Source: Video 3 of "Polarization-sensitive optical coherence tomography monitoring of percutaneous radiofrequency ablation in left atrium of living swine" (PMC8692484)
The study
The authors built a forward-viewing catheter combining polarization-sensitive optical coherence tomography (PSOCT) with a radiofrequency ablation electrode, and used it in the left atrium of healthy living pigs, and in excised pig atria, to image wall thickness and monitor ablation.

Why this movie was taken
The text supplied does not describe it. It is probably an in vivo example for judging the stability of PSOCT image streams; the site, and whether energy is being delivered, are unsure. Top: structural image (grey, intensity SNR 0-40 dB). Bottom: net retardance (blue 0 to red 2.5 rad), birefringence accumulated through depth; aligned muscle and collagen are birefringent, and heat damage can alter this. The probe rotates, scanning a 0.7 mm diameter cone; depth runs downward. Arrows labelled "Artifacts" mark lines that are not tissue; in a similar figure the paper attributes these to reflections within the probe. Raw data were collected at 24 frames/s; movie timing is not stated. No scale bar or clock.
Question the movie was meant to answer (inferred): do the structural image and the net retardance pattern change during the recording, and if so how, when and where?

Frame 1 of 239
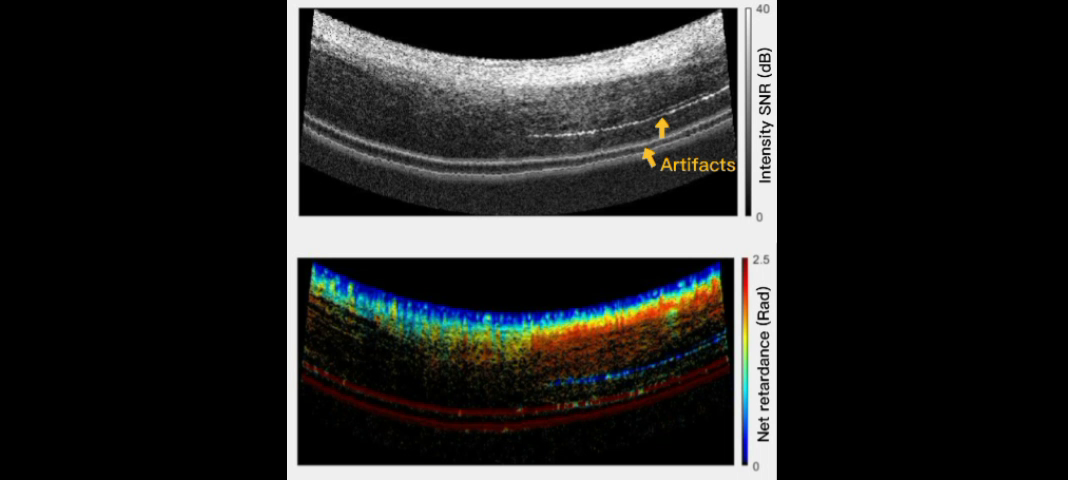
The tissue facing the catheter is probably the left atrial wall of a living pig: a thin endocardium rich in collagen and elastin over bundles of cardiomyocytes that conduct the impulse and contract with each beat. Aligned myofibrils and collagen are birefringent, so net retardance accumulates as light crosses ordered tissue. In other work, radiofrequency heating denatures these proteins and weakens that build-up; the recording can test whether it holds steady or changes here, though whether energy is being delivered is unknown.

At this moment the wall seems to be in steady contact with the probe, presenting a smooth, unbroken, strongly scattering surface layer. Ordered fibres appear to be preserved, because retardance climbs from near zero at the surface to roughly 2 rad within a shallow depth along one side of the scanned arc. Elsewhere it rises more slowly and patchily, with a fairly abrupt transition near the middle. The fibres there may be less aligned, tilted toward the beam or under thicker endocardium; uneven contact or earlier heating could also contribute, and one frame cannot separate these. Tissue signal fades before any outer wall boundary appears, so wall thickness cannot be read; the sharp deep lines are probe reflections, not epicardium.

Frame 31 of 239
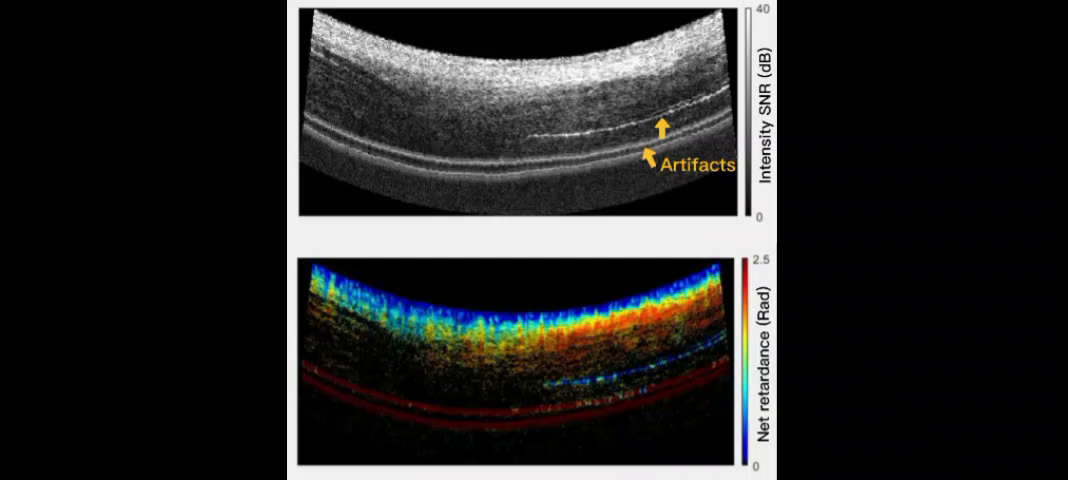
The wall holds its fibre organisation over this interval, with no progressive loss of birefringence, while light returning from its deeper muscle dips and recovers. On the strongly retarding side, net retardance still climbs to about 2 rad at shallow depth. Backscatter below that band falls near frame 14, recovers, and falls again by frame 31. Around the first dip, the bright layer at the opposite edge of the arc briefly reaches deeper. A short change in how the beating wall presses or tilts against the probe would do this and reverse; heat damage would not. Two dips are too few to call a rhythm.

The mid-arc transition and the probe reflection step to and fro together on every successive frame, so most of that movement comes from alternating sweeps. The retardance image also runs three frames ahead of the structural one, so each event appears there first.

The endocardium stays against the probe without a gap. Faint layering on the weakly retarding side, possibly muscle sheets, comes and goes.

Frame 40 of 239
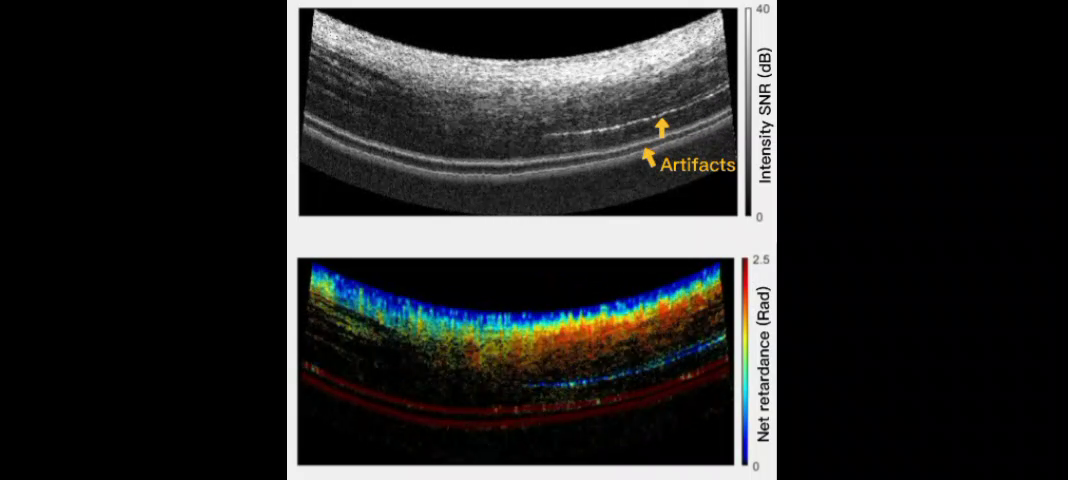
The muscle beneath the strongly retarding side refills with usable signal as the wall recovers from the dip at frame 31, and its birefringent architecture is kept. Deep backscatter there rises by about a fifth in the first several frames and then levels off. Net retardance still rises from near zero to about 2 rad just below the endocardium, so the aligned myocyte bundles or collagen are probably unchanged and more light is returning from them. Firmer contact or a better beam angle after a brief wall movement would explain this; tissue does not rebuild in a third of a second.

The transition toward the weaker side and the probe reflection keep alternating together from frame to frame, as sweep alignment would produce, so neither marks tissue motion.

On the weakly retarding side, the bright surface layer withdraws slightly and the deeper layers parallel to the surface return more light. They may be stacked muscle sheets with connective tissue between them; new layers would not form this quickly. Contact remains unbroken.

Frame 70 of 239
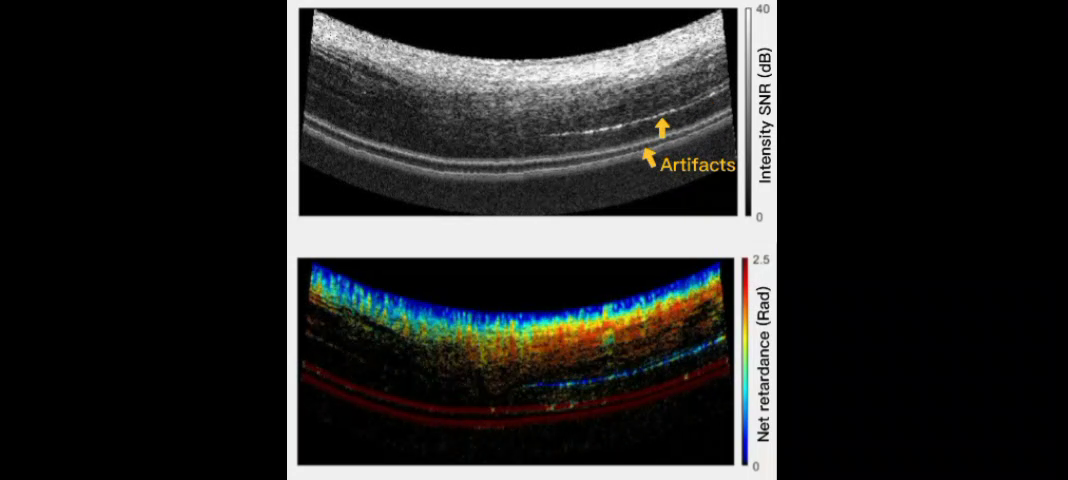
The wall now shows a rhythm that is probably the heartbeat. Light from the deeper muscle on the strongly retarding side drops briefly near frames 47 and 63, after the earlier dips near 14 and 31. The spacing is 16-17 frames, about 0.67 s or 90 per minute at 24 frames/s; anaesthetised pigs in another study had a median of 87 (PMC13196969). Sweeps alternate every frame, so their period cannot explain it. No ECG confirms the source.

The aligned fibres persist: net retardance still reaches about 2 rad just beneath the endocardium, without the steady fall that denaturation should cause.

A small pocket of lower retardance appears within that band between dips, at about frames 49-57 and again from 65, and is nearly absent around 61. It returns at the same place when sweeps of the same direction are compared, so it is probably a real feature carried in and out of view each beat, such as a crossing bundle or a little connective tissue. It is too small to call a lesion.

On the weaker side, the deeper layers brighten and fade within each cycle.

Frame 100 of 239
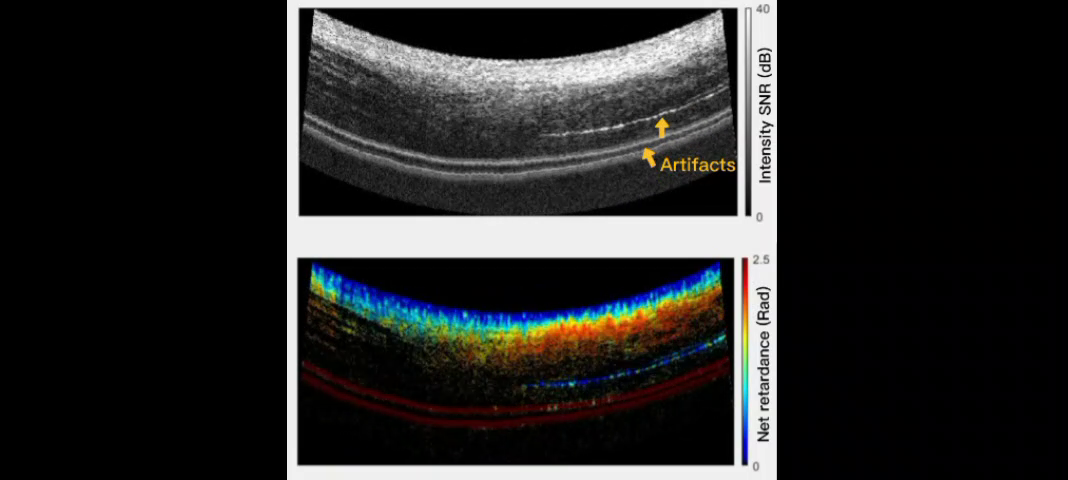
The wall keeps beating against the probe with its fibre order intact. Deep backscatter on the strongly retarding side dips again near frames 79 and 95, each time 16 frames after the last, and recovers fully in between. Net retardance reaches about 2 rad at a similar shallow depth throughout, so the varying signal reflects how much light comes back rather than loss of birefringence.

The low-retardance pocket lasts to about frame 73, disappears by 77 as the next beat reaches the retardance image, and returns only faintly in the following cycle; at frame 100 it is absent. Recurrence in successive beats at one place argues for a tissue feature more than speckle. Its fading suggests that the imaged plane is also shifting slowly, perhaps with breathing or a small catheter movement.

On the weaker side, the fine layers fade and return once per cycle and are visible again at the end. This repeated reversibility supports stacked muscle sheets moving in and out of favourable view, probably with each heartbeat. Contact remains unbroken.

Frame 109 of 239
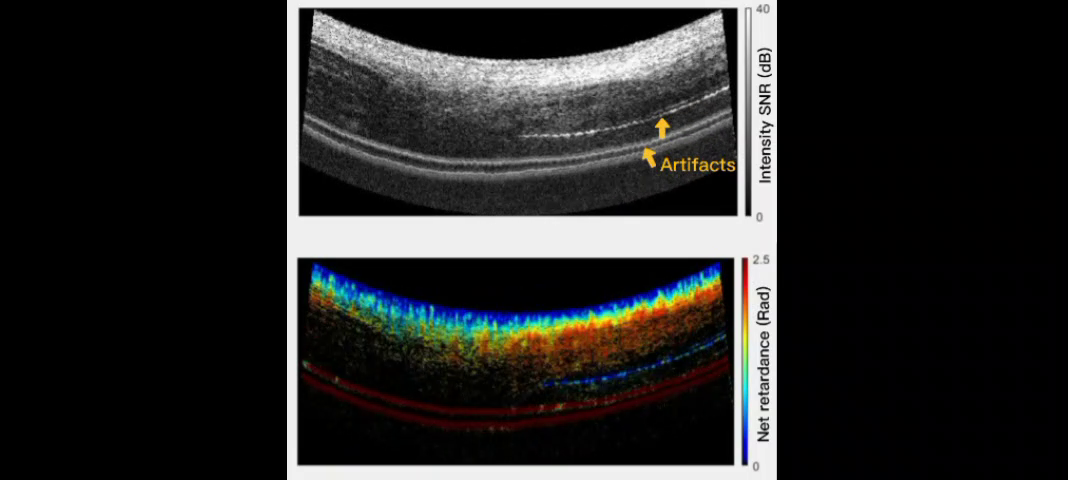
The next beat reaches the wall at the end of this interval, and the muscle on the strongly retarding side changes unevenly with its fibre order intact. Net retardance still reaches about 2 rad at a similar shallow depth. Nearer mid-arc, the deep retardance signal first weakens, then strengthens by about a quarter within roughly three frames around frame 107, while the same depth farther out weakens. The steep rise under the endocardium is unchanged, so the fibres have probably not become more birefringent; a different patch or angle of muscle is being imaged. Heating can also alter scattering, but not usually within an eighth of a second, and the maintained retardance gives it no support.

In structure, which lags by three frames, deep backscatter nearer mid-arc is falling as in earlier beats.

On the weaker side, the fine layers persist for most of the interval and then largely fade, leaving mainly the shallowest interface near the edge. The two sides change differently at each beat, which fits a small tilt or shift of the wall better than uniform damage.

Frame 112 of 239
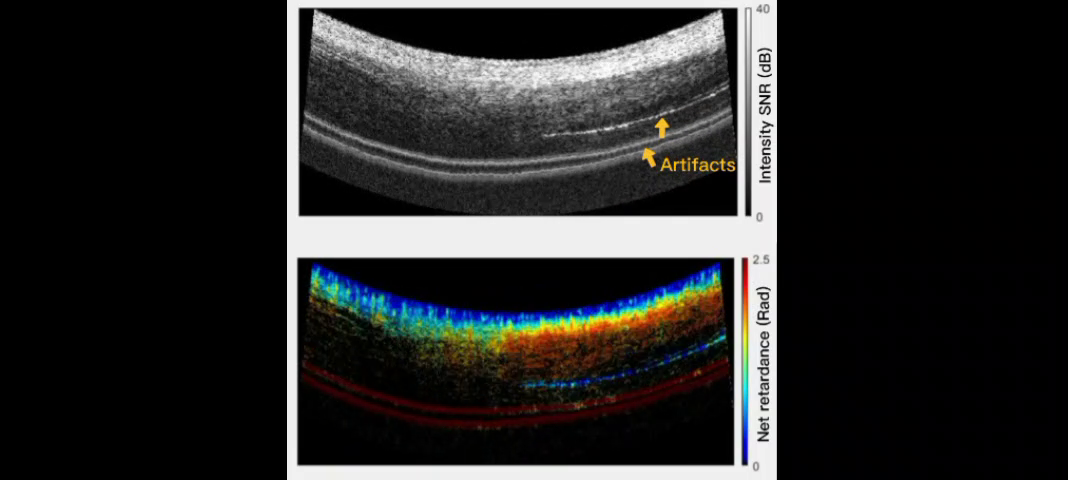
The beat passes through the wall in these three frames, an eighth of a second at 24 frames/s. In the retardance image, the deep signal gained nearer mid-arc on the strongly retarding side is lost again by the last frame, falling by about a quarter. In the structural image, three frames behind, backscatter farther out on that side drops while the opposite edge of the arc gains a brighter interface that reaches deeper. This exchange between the sides fits a brief tilt or shift of the wall against the probe. Aligned fibres still bring net retardance to about 2 rad just beneath the endocardium, so birefringence is unaffected.

The probe reflection jumps in opposite directions in the two images. That follows from their three-frame offset, because neighbouring sweeps alternate in alignment and an odd offset pairs opposite sweeps. The shifting transition toward the weaker side is largely part of this alternation.

The interface at the weaker edge is too clear to be speckle alone and probably bounds a muscle sheet or connective tissue. Contact remains unbroken.

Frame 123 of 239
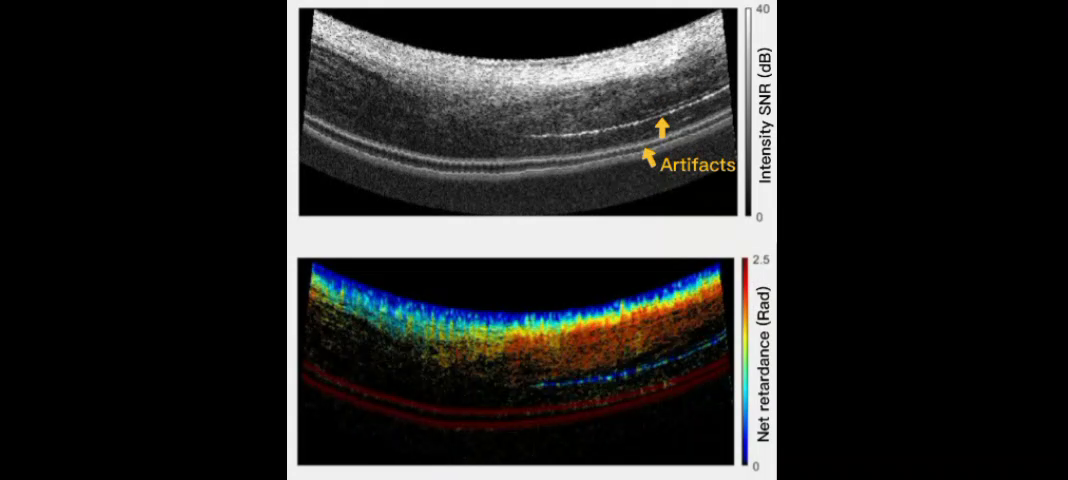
The muscle on the strongly retarding side recovers from the beat and again scatters light back from deeper, with its fibre order intact. Backscatter toward the outer part of that side rises by about a tenth within the first several frames and then holds. Net retardance still reaches about 2 rad at a similar shallow depth, so the fibres have probably not gained or lost alignment; light is returning from muscle already present.

At the last frame, deep retardance signal nearer mid-arc jumps by about a quarter, while the outer edge weakens. This comes about 16 frames after the similar jump near frame 107, so the next heartbeat is probably starting; the structural image, three frames behind, has yet to show it. Heating can also raise scattering, but it would not keep time with the heart.

A low-retardance patch appears briefly within the band and vanishes, which one short appearance cannot separate from speckle. On the weaker side, the interface brightened by the last beat fades and the deeper layering returns faintly.

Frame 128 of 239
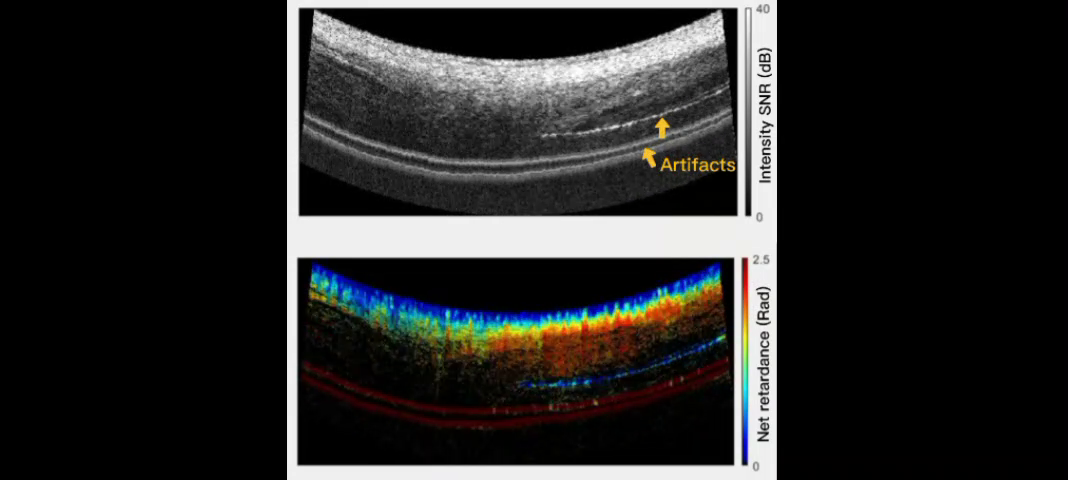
The next heartbeat probably moves the wall against the probe, and the extra depth at the outer part of the strongly retarding side is lost. The scattering layer beneath the endocardium thins there by about a tenth, while the deep retardance signal nearer mid-arc stays high until the last frame. The fibres remain ordered, since net retardance still reaches about 2 rad just under the endocardium. Coagulated tissue would not be expected to vary in this way within a fraction of a second, which weakens heating as a cause of the changing backscatter.

On the weaker side, a fine interface near the edge sharpens and reaches deeper as the opposite side loses depth. The same exchange occurred about 16 frames earlier, near frame 112, so it follows the rhythm of the earlier dips. Each beat may tilt the contact plane slightly, compress one side, or slide a new plane of layered muscle under the beam; the images cannot separate these. Contact remains unbroken.

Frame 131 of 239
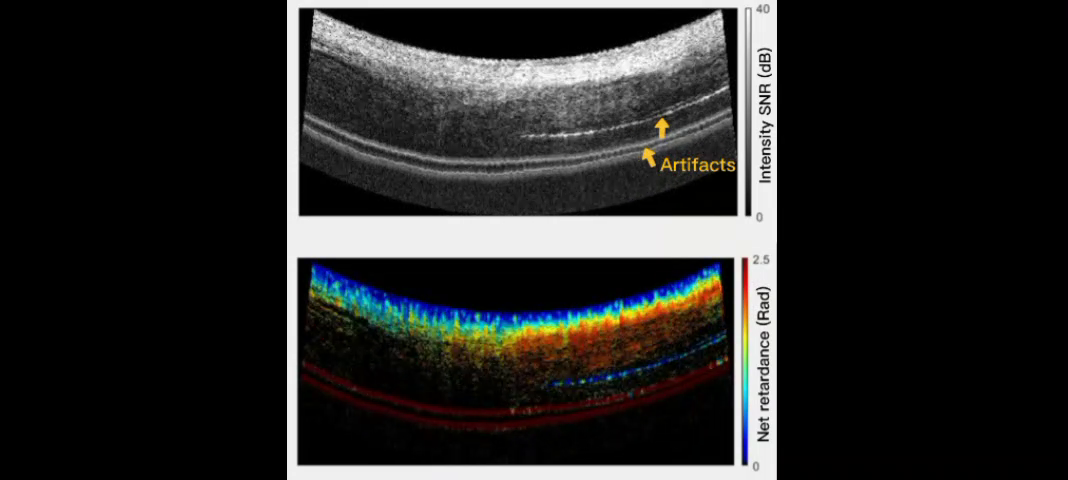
The wall begins to settle back from the beat over these three frames. On the weaker side, the sharpened interface holds for two frames and then fades in the last, just as backscatter begins to return on the outer part of the strongly retarding side. That simultaneous reversal supports a small wall movement with each beat. Aligned fibres still carry net retardance to about 2 rad just beneath the endocardium, and usable signal still returns from muscle below, so nothing suggests denaturation.

A separate, faster change alternates from frame to frame. At the outermost part of the strongly retarding side, the high-retardance band becomes more even, then patchy, then more even again, together with the mid-arc transition and the probe reflection. Successive sweeps are evidently aligned differently, so outer detail should be compared only between sweeps of the same direction. The beat-related exchange is slower than this and cannot be explained by it.

Contact remains unbroken.

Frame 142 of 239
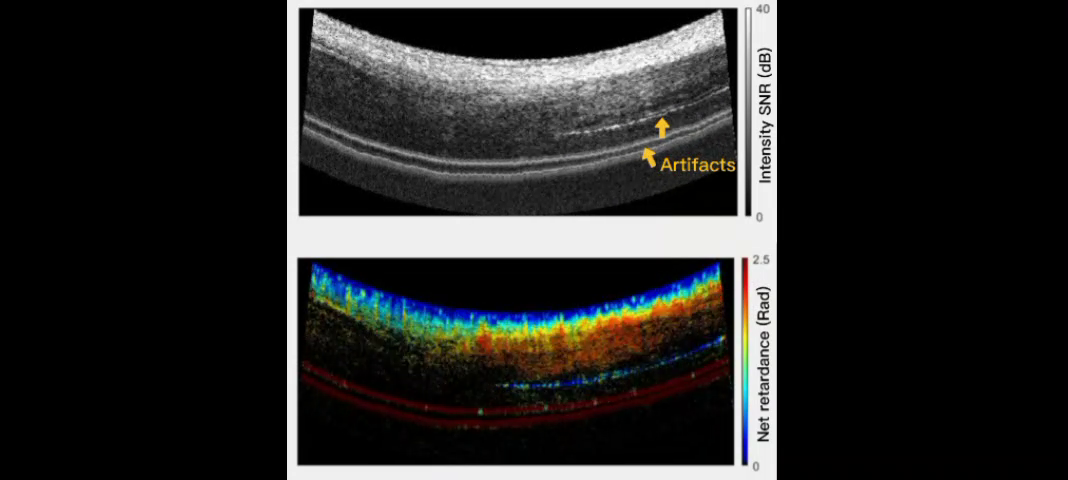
Another beat reaches the wall at the end of this interval, again about 16 frames after the last. After a quieter stretch, the deep retardance signal nearer mid-arc on the strongly retarding side rises sharply at about frame 139 and stays high, while the outermost part weakens in sweeps of one direction. In structure, which trails by three frames, backscatter on the outer part is falling. Net retardance still reaches about 2 rad just beneath the endocardium, arguing against denaturation; a low-retardance streak across the band lasts only about two frames.

On the weaker side, a fine interface near the edge reappears as the outer part opposite loses depth. This is the third such exchange in succession at the same spacing, so a cardiac rhythm is likely. Slight tilt, local compression or sliding of layered tissue with each heartbeat would explain it better than alternating sweeps, which repeat every two frames. During these beats the muscle nearer mid-arc gains deep signal, so the movement redistributes light rather than dimming the whole side.

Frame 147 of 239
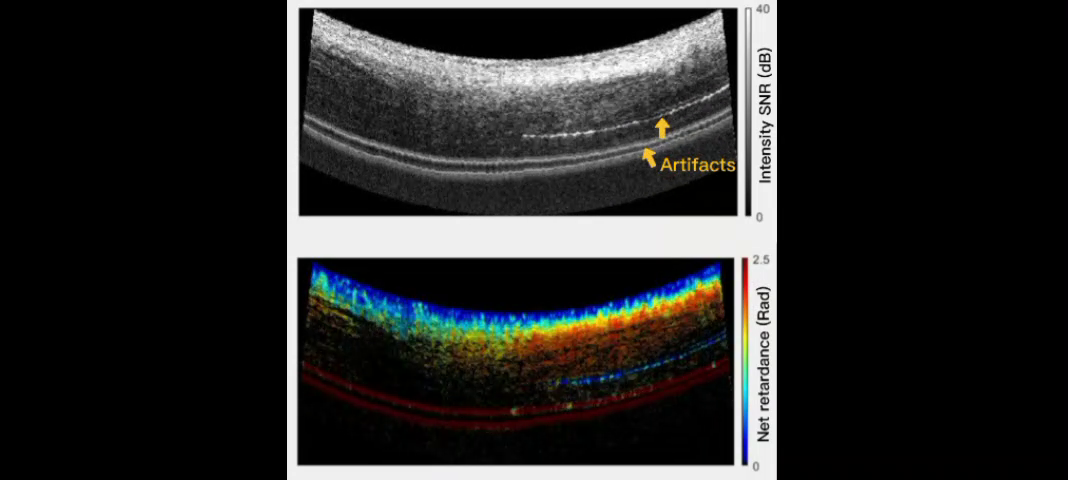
The beat subsides, and the muscle nearer mid-arc on the strongly retarding side loses about a third of the deep retardance signal it had just gained. As the signal drops, thin streaks parallel to the endocardium appear within it and persist over the last frames. They may be stacked myocyte sheets with connective tissue between them, made visible by a different tissue plane or beam angle; a weaker, more broken signal could also look streaked. Net retardance still reaches about 2 rad just beneath the endocardium, so there is no sign of denaturation.

The outer part of this side regains deeper retardance signal, so its loss was reversible. A low-retardance gap lasts only about one frame. The mid-arc transition moves with the probe reflection, so scan alignment probably explains that shift.

On the weaker side, the bright interface at the edge peaks in structure at about frames 143-146, reaching deeper, then gives way to fainter layering by the last frame. It thus recovers as the opposite side does. Contact remains unbroken.

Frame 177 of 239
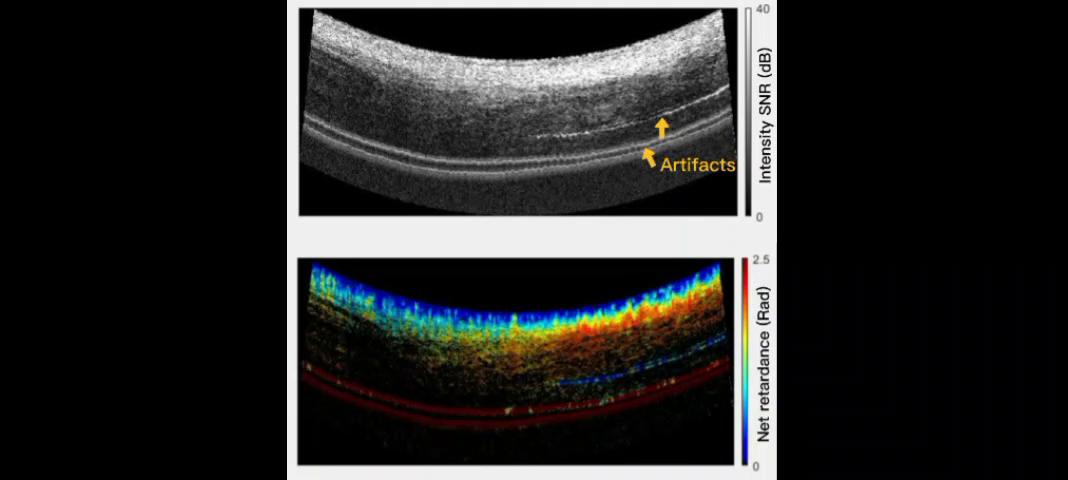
The wall keeps its aligned fibres through two more probable heartbeats in just over a second. Backscatter from the outer muscle on the strongly retarding side dips near frames 160 and 175 and recovers in between. At each dip, the bright layer at the weaker edge of the arc reaches deeper for a few frames, so the exchange between the two sides recurs with the beat. That strengthens movement of the wall against the probe, by tilt, compression or sliding, as its cause.

Net retardance still climbs to about 2 rad beneath the endocardium. The climb looks ragged and the deep signal weak in the last frame, but the first frame was similarly weak. Both fall just after a beat, so comparing them shows no lasting loss of birefringence or gain in scattering. The mid-arc transition moves back and forth with the probe reflection, so scan alignment explains much of it.

The surge of deep signal nearer mid-arc accompanies the first of these beats and is almost missing from the second. The tissue plane has probably shifted slowly. Contact remains unbroken.

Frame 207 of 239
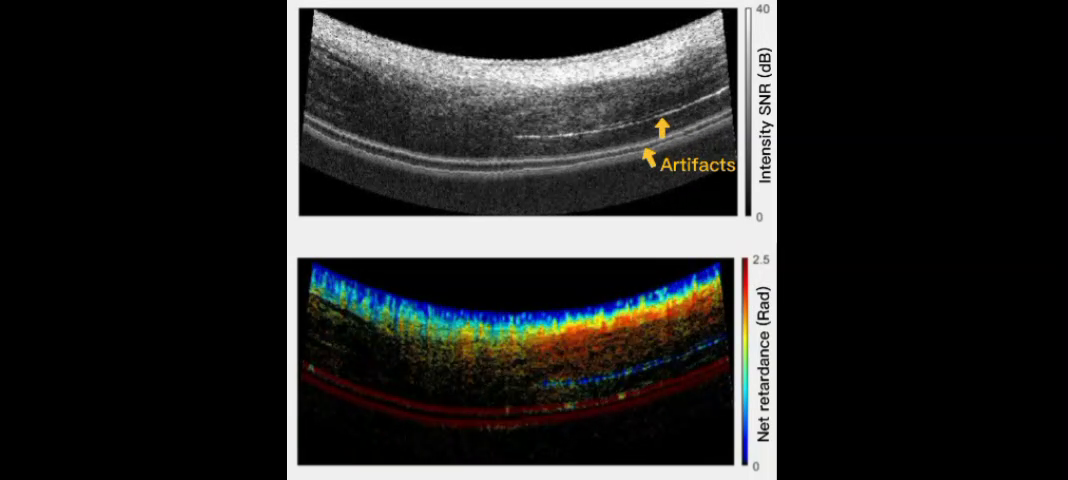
The wall refills with deep signal after each beat, so the weak, ragged appearance at the last note was a passing phase of the cycle and not lost birefringence. On the strongly retarding side, deep backscatter rises to plateaus near frames 184 and 200 and dips again near 191 and 207, keeping the 16-frame spacing. Aligned fibres still carry net retardance to about 2 rad just beneath the endocardium at the same depth as before. The interval ends in a dip, with deep retardance signal again modest. Brief low-retardance streaks cross the deeper muscle and soon vanish, as speckle or a passing change in the light path would.

On the weaker side, the deeper layers return most light just before each beat and fade as it passes. A structure that reappears on schedule is more likely real tissue, probably muscle sheets with connective tissue between them, moved in and out of favourable view by the beating atrium. Contact remains unbroken.

